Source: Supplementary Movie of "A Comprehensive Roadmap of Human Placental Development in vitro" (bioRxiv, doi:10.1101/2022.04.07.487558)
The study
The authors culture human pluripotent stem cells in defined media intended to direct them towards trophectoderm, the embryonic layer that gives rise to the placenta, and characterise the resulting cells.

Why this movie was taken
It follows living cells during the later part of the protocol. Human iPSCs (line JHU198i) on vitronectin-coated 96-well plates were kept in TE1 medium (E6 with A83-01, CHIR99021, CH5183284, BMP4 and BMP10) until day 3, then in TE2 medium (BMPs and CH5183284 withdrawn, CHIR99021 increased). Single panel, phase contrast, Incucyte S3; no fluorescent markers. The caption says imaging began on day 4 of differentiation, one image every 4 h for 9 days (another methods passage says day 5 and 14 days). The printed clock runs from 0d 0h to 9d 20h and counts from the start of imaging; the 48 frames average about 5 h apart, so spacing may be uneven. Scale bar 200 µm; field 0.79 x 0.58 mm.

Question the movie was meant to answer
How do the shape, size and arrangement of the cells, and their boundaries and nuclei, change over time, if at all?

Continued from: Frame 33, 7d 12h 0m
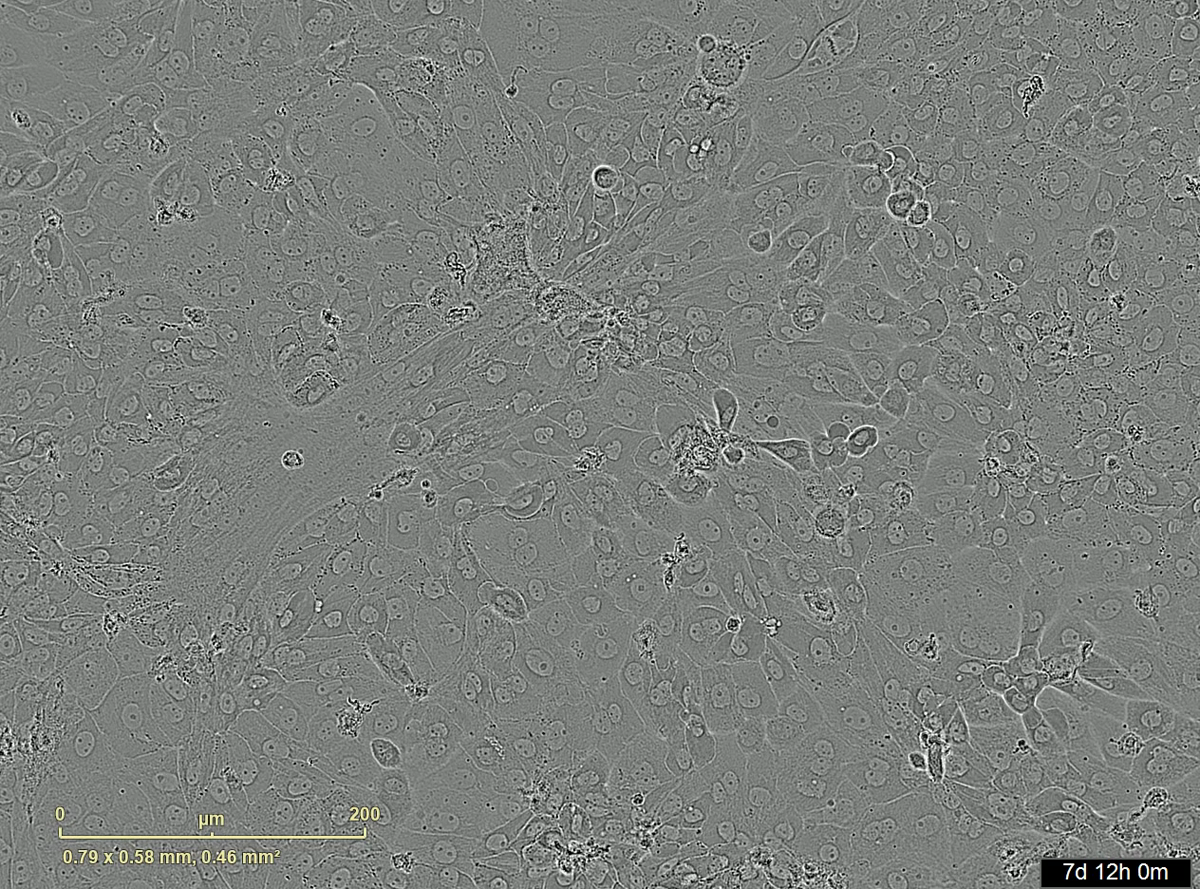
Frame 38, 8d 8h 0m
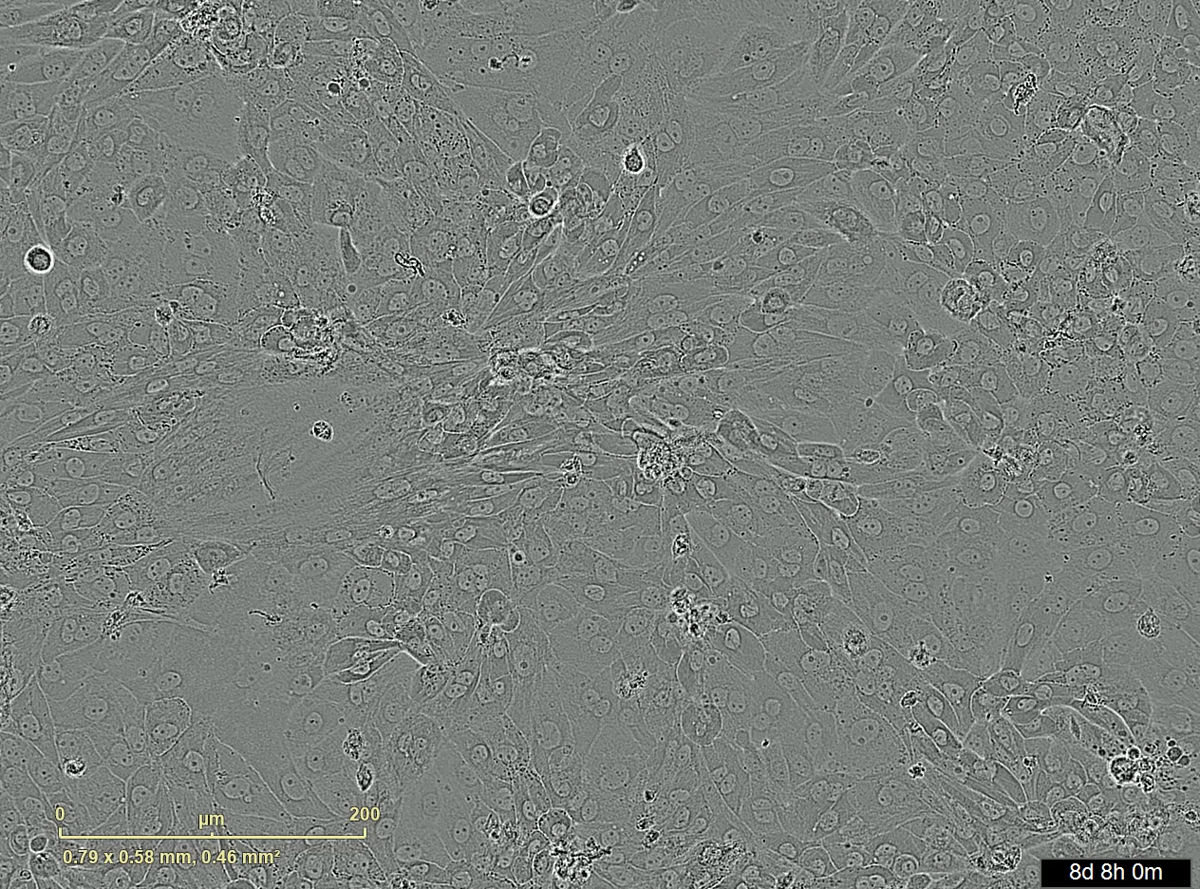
The sheet relaxes a sixth time between 7d 20h and 8d 0h, about 24 hours after the fifth, fitting a near-daily shared cue such as a medium change. The raised chain beside the central clump and the star-shaped group at the lower crowded side flatten; the broad granular mass above the central strand is lost at the same step, again suggesting detachment. Tension returns patchily by 8 h, mainly in narrow cells at those two sites.

Over the whole interval, slender cells align into a longer band joining the striated area to the central debris. A granular ball over that area and the central clump end about 45 µm closer, mostly before 8d 4h. Sustained actomyosin pulling would explain this, though the ball could be sliding on the surface.

One smooth sphere above the centre persists for 8 h and becomes irregular, favouring death over mitosis. I can't confidently follow the multinucleate territory through the remodelling, so fusion remains unproven.

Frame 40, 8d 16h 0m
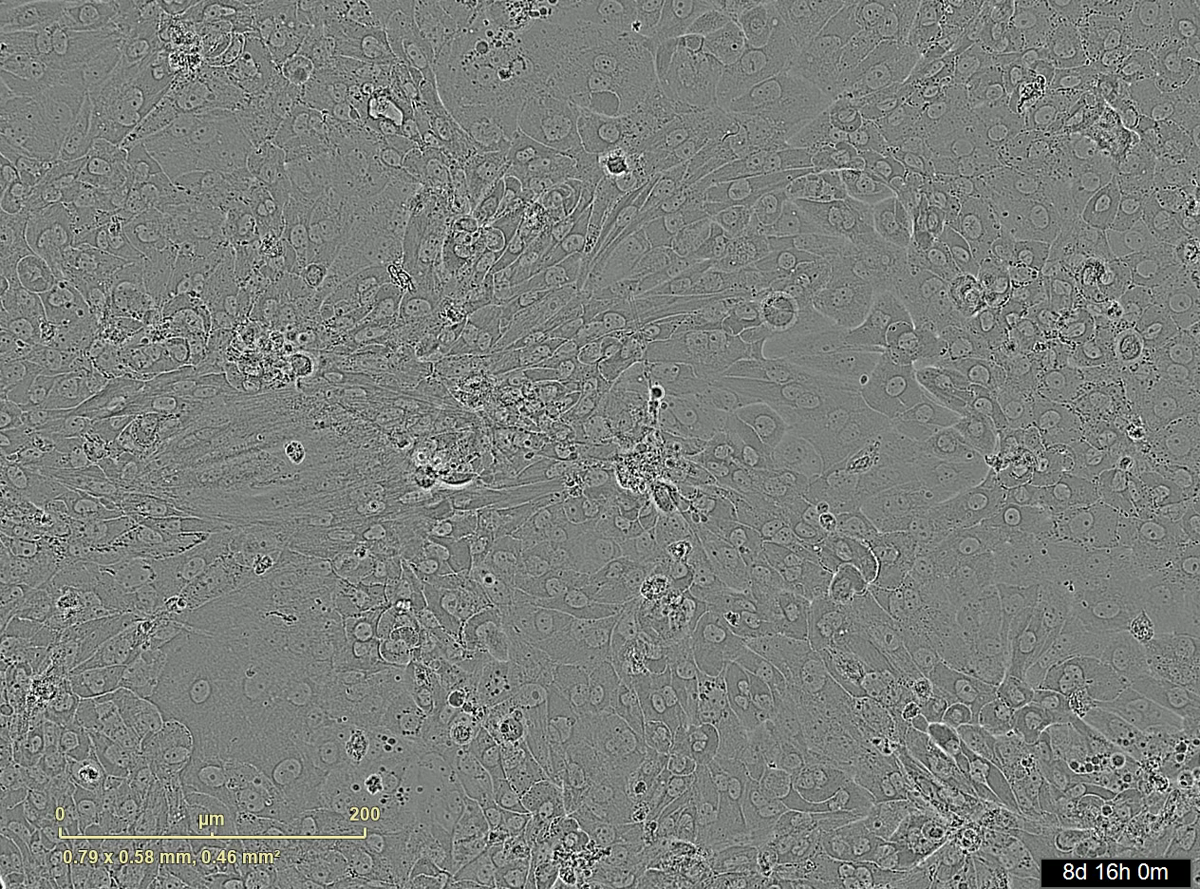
The central band is reorganising locally while other cells relax or spread, so this is a redistribution of strain and not another synchronous collapse. The striations tighten across the formerly smoother area as flanking slender cells close in. The granular ball above it reverses course, moving about 20 µm back away from the central debris, almost all by 12h. Cells at the far end of the band may now be winning the pull, but the texture beneath changes too much to show that it moves with the ball, so the ball could instead be sliding.

On the crowded side of the band, spiky raised cells present at 12h flatten by 16h into a broad, nucleus-poor region with sharp, bowed edges, suggesting thin, stretched cells, though a small gap is possible. The star-shaped group also relaxes, while tapered cells at the lower crowded corner stay taut.

At the band's core, raised wedge-shaped cells give way by 16h to a blebbed, bright-edged mass, probably dying or detaching cells. The lower-corner clump breaks into scattered dark droplets, and similar droplets multiply near the upper edge, either vacuoles or settled remnants. Large territories remain, but fusion is unproven.

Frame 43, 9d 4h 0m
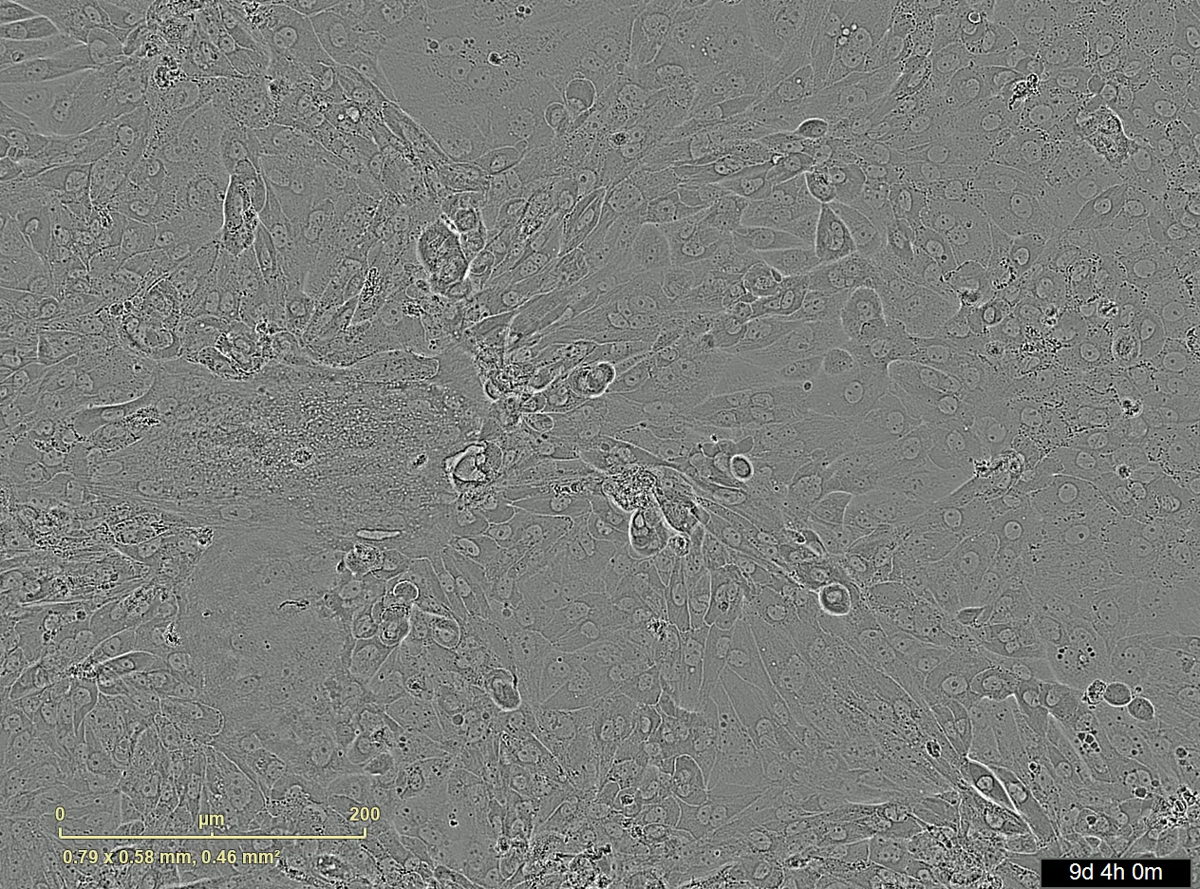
The sheet relaxes a seventh time between 8d 20h and 9d 0h, again about a day after the last, and the striated band fails as a pulling structure. Its fine, parallel striations largely give way to a dense field of tiny granules or vesicles, with few recognisable nuclei. If they were actomyosin bundles in stretched cells, those cells have probably lost tension and are now vacuolating, blebbing or dying, though settled debris could look similar. By 9d 4h the field has a smooth, bowed margin along its upper side, and the smooth, nucleus-poor territory below it has extended toward it, leaving either very thin cells or bare substrate.

At the band's core, a large folded mass rises at 8d 20h, then shrinks to a bright-edged remnant, fitting detachment. A broad granular mass beside it at 9d 0h resolves into separate narrow and rounded cells within 4 h, so it was probably not a syncytium. Raised cells reappear around old debris by then, a faster local recovery than recently. New smooth spheres and one close pair could be dividing, but earlier lookalikes often died.

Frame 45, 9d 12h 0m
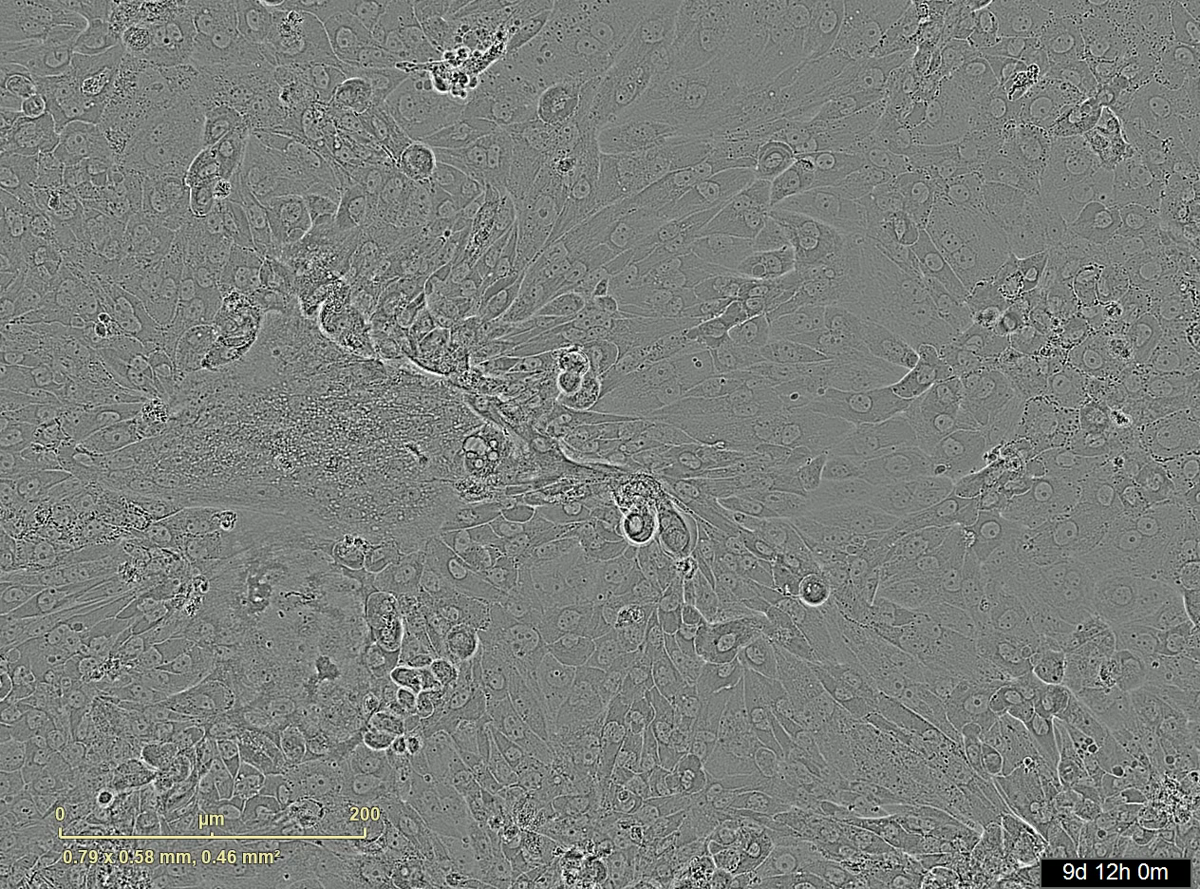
The sheet is contracting along the edge of the failed striated area, so strain has moved to its border. Scattered narrow and granular cells on the upper margin draw together: short bright-edged arcs at 8h join by 12h into a thick oblique ridge reaching the central debris, with tapered cells above pointing at it. A shared actomyosin cable along a free or weakly held edge would explain this. A smooth strip opens between ridge and granular field, either bare substrate or very thin cells. The field itself stays granular, with no sign of regaining its striations.

The bright-edged remnant at the band's core did not simply detach, as I had suggested: it becomes a rounded body with several large vacuoles. A nearby rounded cell blebs by 8h and persists, fitting death. Dark ragged clumps appear in the smooth lower territory, settled debris or a tearing thin cell, while lobed cells gather beside it. Away from these sites, many borders still separate single, nucleolated nuclei.

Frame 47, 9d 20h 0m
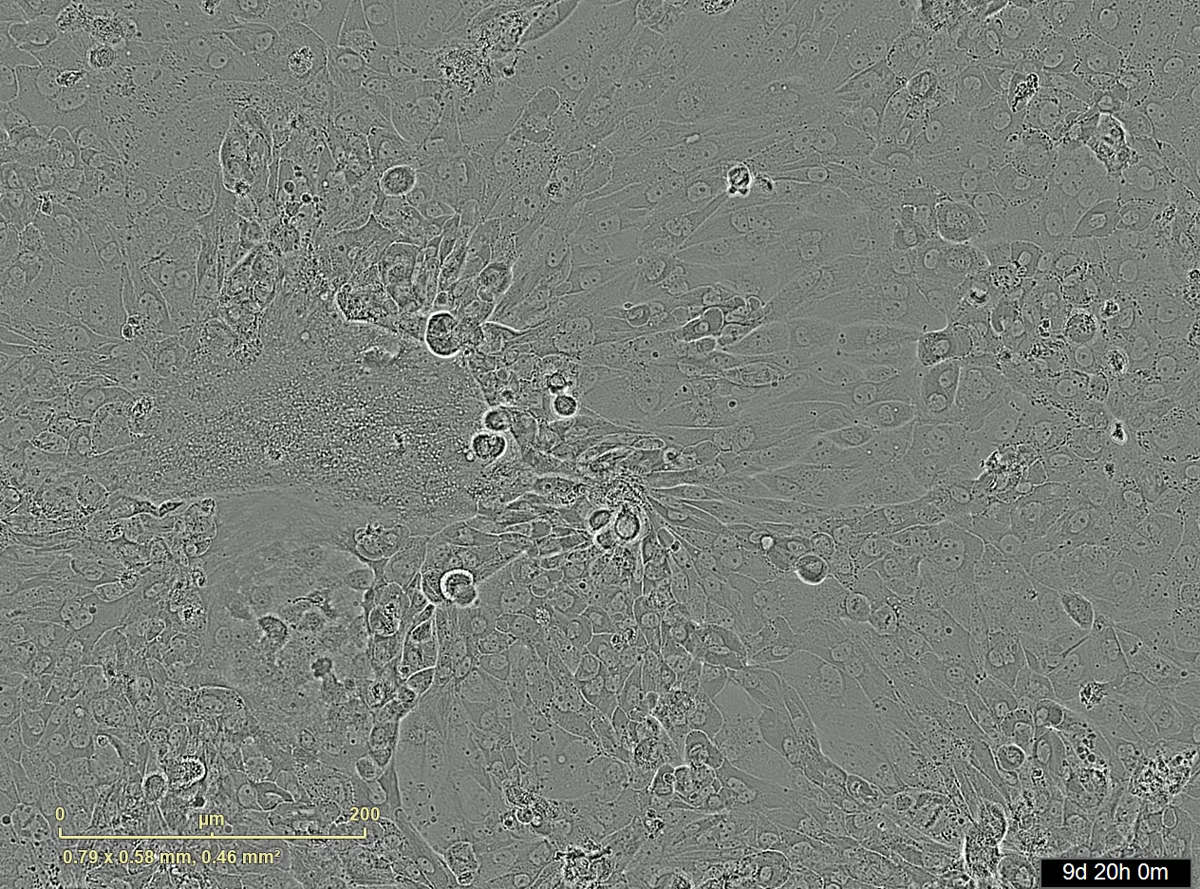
The ridge along the granular field is failing as a pulling edge, and strain now gathers in two other places. The thick band joining it to the central debris thins by 16h; by 20h it has broken into separate granular and rounded cells, with a large sphere left in its middle. Cells around the debris become a fuller radial fan, fitting contraction toward a shared focus. Beside the smooth lower territory, lobed cells first flatten, then form a taut, bright-edged chain by 20h, probably actomyosin-rich cells holding a weakly anchored margin. Whether that territory is bare remains unclear.

The vacuolated body gives way to two rounded bodies, and the blebbing cell nearby leaves two small, condensed ones, fitting death better than division. Another synchronous collapse is not evident.

The movie thus ends with a heterogeneous, locally deteriorating epithelium. Many borders still separate single, oval, nucleolated nuclei; neither widespread fusion nor trophoblast identity is established by shape alone.

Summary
These iPSC-derived cells form an epithelium that balances cortical tension, probably actomyosin-based, against adhesion and spreading while it loses cells. At 0d 0h the sheet is nearly confluent, small-celled on one flank and broader elsewhere, and as flat as after its later collapses. Raised, bright-edged polygons and spindles build up, peaking at 0d 20h and 2d 12h, then flatten almost together by 1d 0h, 1d 20h, 5d 0h, 6d 0h to 6d 4h, 7d 0h, 8d 0h and 9d 0h; nothing is seen between 2d 12h and 4d 20h. Early on, tension returns within about 8 h; from 5d it returns patchily, mostly around debris. Some rounded cells turn granular and bleb, fitting apoptosis, and dead material studs much of the sheet by 4d 20h. Survivors spread while neighbours pull into fans around debris, and a large load is shed by 7d 0h. A striated, apparently stretched band forms by 7d 12h, tightens through 8d 16h, then gives way to a granular field by 9d 0h. By 9d 20h the epithelium is heterogeneous and locally failing, with many nucleated cells still in place.

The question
The movie answers this partly. Shape and arrangement clearly change: a mostly polygonal sheet (0d 0h, 1d 16h) becomes a mixture of broad flat cells, slender fans, debris and nucleus-poor territories (5d 0h, 7d 12h, 9d 20h). Cells thin out: in one 210 x 170 µm patch on the crowded half, a rough hand count falls from about 60 nuclei at 0d 0h to about 45 at 6d 4h and 9d 0h, so the remaining cells must cover more area on average. Borders alternate between sharp and straight when tense (1d 16h) and thin, curved or beaded when relaxed (5d 0h). Where visible, most nuclei stay oval, nucleolated and roughly 15–20 µm long, with no clear overall change in size. Possible multinucleate territories (7d 12h) do not prove fusion. One unlabelled field sampled every few hours cannot settle division rates, membrane loss or trophoblast identity.

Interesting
The collapses of tension recur near the same hour of each observed day from 5d to 9d, which suggests a response to fresh medium or handling. I am confident they recur, moderately confident about the cause; fine detail stays sharp as the bright edges vanish, so simple loss of focus is unlikely. Shift the feeding times, compare fresh with conditioned medium and sham handling, and image myosin activity with a fixed focus.

Neighbours converge on debris for days, often without expelling it, while the striated band loses its striations abruptly between 8d 20h and 9d 0h, together with a sheet-wide relaxation; it may have lost tension, detached or died. The convergence is clear; the mechanics are a guess. Laser-cut strands to measure recoil, inhibit myosin, and label paxillin, E-cadherin and caspase activity.

At 7d 12h, below the centre, several nuclei share a smooth territory with a traceable outer border. It could be a syncytium, failed cytokinesis or cells with unseen membranes; my confidence is low. Mix cells carrying two cytoplasmic colours, label membranes and nuclei, image every 10 minutes, and stain for syncytin, hCG and SDC1.

